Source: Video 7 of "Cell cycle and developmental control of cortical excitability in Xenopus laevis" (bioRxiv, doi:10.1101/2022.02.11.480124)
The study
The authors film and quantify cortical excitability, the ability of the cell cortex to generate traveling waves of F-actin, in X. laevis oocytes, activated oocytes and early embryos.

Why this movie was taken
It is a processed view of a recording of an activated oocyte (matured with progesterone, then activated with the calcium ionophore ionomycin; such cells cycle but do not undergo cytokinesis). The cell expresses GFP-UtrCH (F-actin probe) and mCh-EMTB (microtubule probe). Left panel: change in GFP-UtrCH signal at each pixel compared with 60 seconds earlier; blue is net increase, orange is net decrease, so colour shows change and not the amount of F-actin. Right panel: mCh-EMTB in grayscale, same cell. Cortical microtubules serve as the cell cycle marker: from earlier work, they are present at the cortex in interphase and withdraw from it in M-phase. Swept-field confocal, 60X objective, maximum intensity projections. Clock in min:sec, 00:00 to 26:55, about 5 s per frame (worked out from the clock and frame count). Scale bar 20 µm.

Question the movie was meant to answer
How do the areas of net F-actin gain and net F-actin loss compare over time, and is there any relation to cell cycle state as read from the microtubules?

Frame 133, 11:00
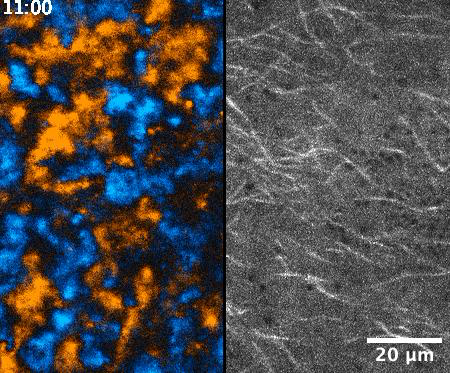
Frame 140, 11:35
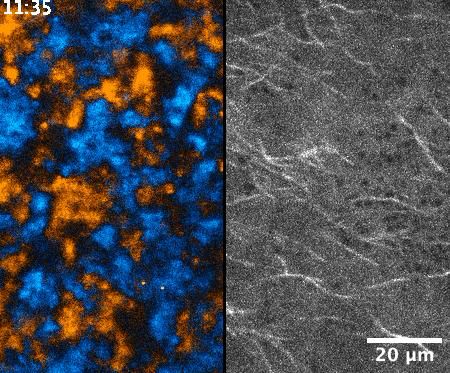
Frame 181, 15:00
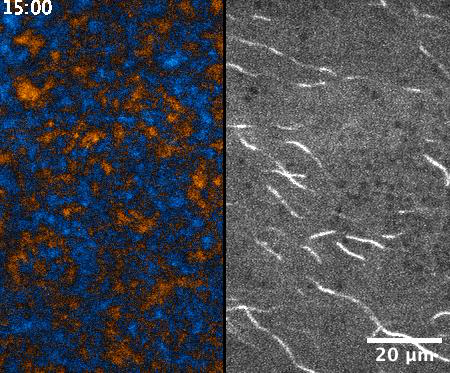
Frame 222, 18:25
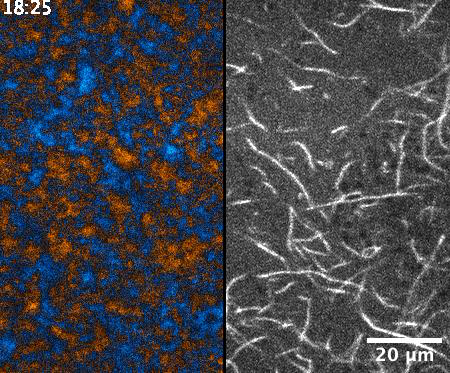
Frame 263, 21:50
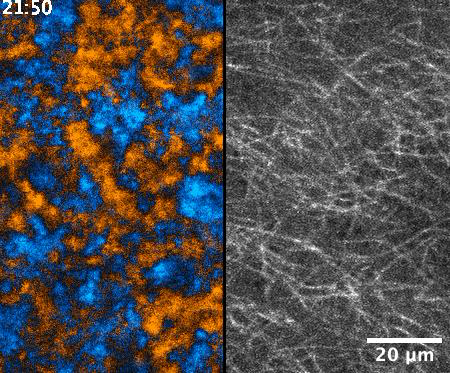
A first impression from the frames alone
The upper cortex is last to go quiet and first to restart actin bouts, yet is poorest in microtubules. Frames: in the upper half, actin patches persist at 12:15 to 13:50 when the lower half is already dim. Weak patches remain visible there at 15:00 and 16:05, and strong patches return there early (19:55). The same upper cortex thins plainly by 11:35, is still sparse at 18:25, and keeps a microtubule-poor area near its corner at 20:45 to 23:00. A mitotic signal crossing the field should make first-off also first-on. Last-off and first-on instead suggests (inference) a local difference in excitability threshold, and the inverse relation to microtubules raises the possibility that local microtubules dampen bouts.

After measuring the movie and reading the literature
Actin stops and restarts in the same order
In the one frog egg filmed here, the upper part of the surface stops its actin bouts slightly later than the lower part but also restarts slightly later, not earlier, and the stronger leftover signal there mostly follows a standing brightness gradient, not a lack of microtubules.

The cortex of an activated frog egg shuts down its actin bouts on entering M-phase and restarts them on leaving. The first reader saw the upper half of one field go quiet last, wake first and carry fewest microtubules, and proposed a local excitability threshold, perhaps set by microtubules. No second oocyte, tile-timed second cycle, Cdk1 reporter or local microtubule loss was available, so cause stays inferred.

Part is seen, in one cell and one M-phase. Actin change in the upper half falls 0.86 min after the lower half (95% CI 0.10-1.89), and weak patches persist there. But that side is brighter throughout, 1.25-fold in interphase in the raw recording of the same cell. Dividing by brightness nearly merges the curves, leaving an 11% excess.

First-on fails, in 0 of 1 cell. Scaled to its own floor and ceiling, the top restarts at 19.97 min and the bottom at 19.60 (CI of lag -0.01 to 0.84; thirds 0.08 to 1.09). In a wider crop, probably of the same cell, the corresponding side is later both to stop (0.30 min, CI 0.02-0.62) and to restart (0.44 min, CI 0.17-0.65). All four tile timings, of actin and microtubules, come later toward the upper left, although the microtubule-return slopes include zero. This is the same-order pattern that the reader said a crossing mitotic signal should give. Two nocodazole-treated embryos show it on the whole-cell scale in 4 of 4 sweeps.

The microtubule claim fails too. Only the top quarter is sparse; the band below is the richest and has high actin. Tile by tile, microtubule amount predicts neither actin amplitude nor restart (all p>0.5). The authors report no obvious change of waves in nocodazole.

Several measurements go against an ordered sweep. In the smaller raw crop, normalised lags include zero, its mean signal falls first on the supposedly late side, and half-rise times and Movie 10 microtubule bands are unordered. Simultaneous change therefore remains a live rival.

The best reading is a small mitotic timing gradient on a fixed brightness gradient. Fitted speeds, 20-60 um/min, are of the order of mitotic fronts in frog extract, whose entry and exit spread from the same origins; a Cdk1 gradient orders cortical events in starfish oocytes. The paper plots field averages and cites Cdk1 trigger waves, without mapping order in the field. Nothing here calls for a new mechanism.

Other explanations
1. Simultaneous change; order comes from brightness and patchy sampling. FOR: Movie 6 normalised lags include zero, several unordered metrics. AGAINST: wider crop, brightness-normalised, CIs exclude zero. 16%.

2. Local excitability threshold (the reader's idea). Needs first-on: 0 of 1 cell; restart is later or equal at the top. FOR: 11% residual contrast after normalising. 4%.

3. Microtubules locally dampen bouts. AGAINST: across 24 tiles, actin amplitude against microtubule fraction rho 0.03 (interphase) and -0.10 (quiet); restart time against microtubule fraction -0.10; quiet duration against microtubule-poor duration 0.12; all p>0.5. The two richest bands have high actin. Authors report no obvious change of waves in nocodazole; two nocodazole embryos still shut down and restart, but no untreated embryo was measured alongside. FOR: 24 small tiles cannot exclude a weak effect, and a local depolymerisation test is missing. 2%.

The source of the brightness gradient (focus tilt, illumination or probe amount) is untested.

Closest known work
Nearest opened: PMC7755385 (passages): fronts of microtubule loss (54 um/min) and later regrowth (32 um/min) from the same place in Xenopus extract; same first-off-first-on logic; no cortex or actin. PMC11237086 (passages): mitotic entry and exit spread from the same loci at 60.2 um/min in extract. PMC5636809 (passages): Cdk1-cyclin B gradient orders a cortical contraction wave (42 um/min) in starfish oocytes, unaffected by nocodazole. Seen in search only: PMC7314552, PMC9206115. Left as new: only the tile-level order of actin and microtubule timing in this single field, an expected consequence.

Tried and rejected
Actin-microtubule tile correlations: none significant. Adaptive-window timing in Movie 8 could induce off-on correlation, so it was redone with fixed separate windows; result held in 4 of 4 but weakened in the right embryo from 0.62 to 0.32. Plane-fit speeds for Movie 8 not used (R2 0.10-0.37 in the left embryo). Rough speeds from half-field lags (50-115 um/min by division) replaced by tile plane fits, since timing also varies left to right. First scale-bar script failed; scale is 75 px for 20 um; the a check times do not use it. Movie 10's printed scale bar disagrees with the matched scale, so its distances are approximate.

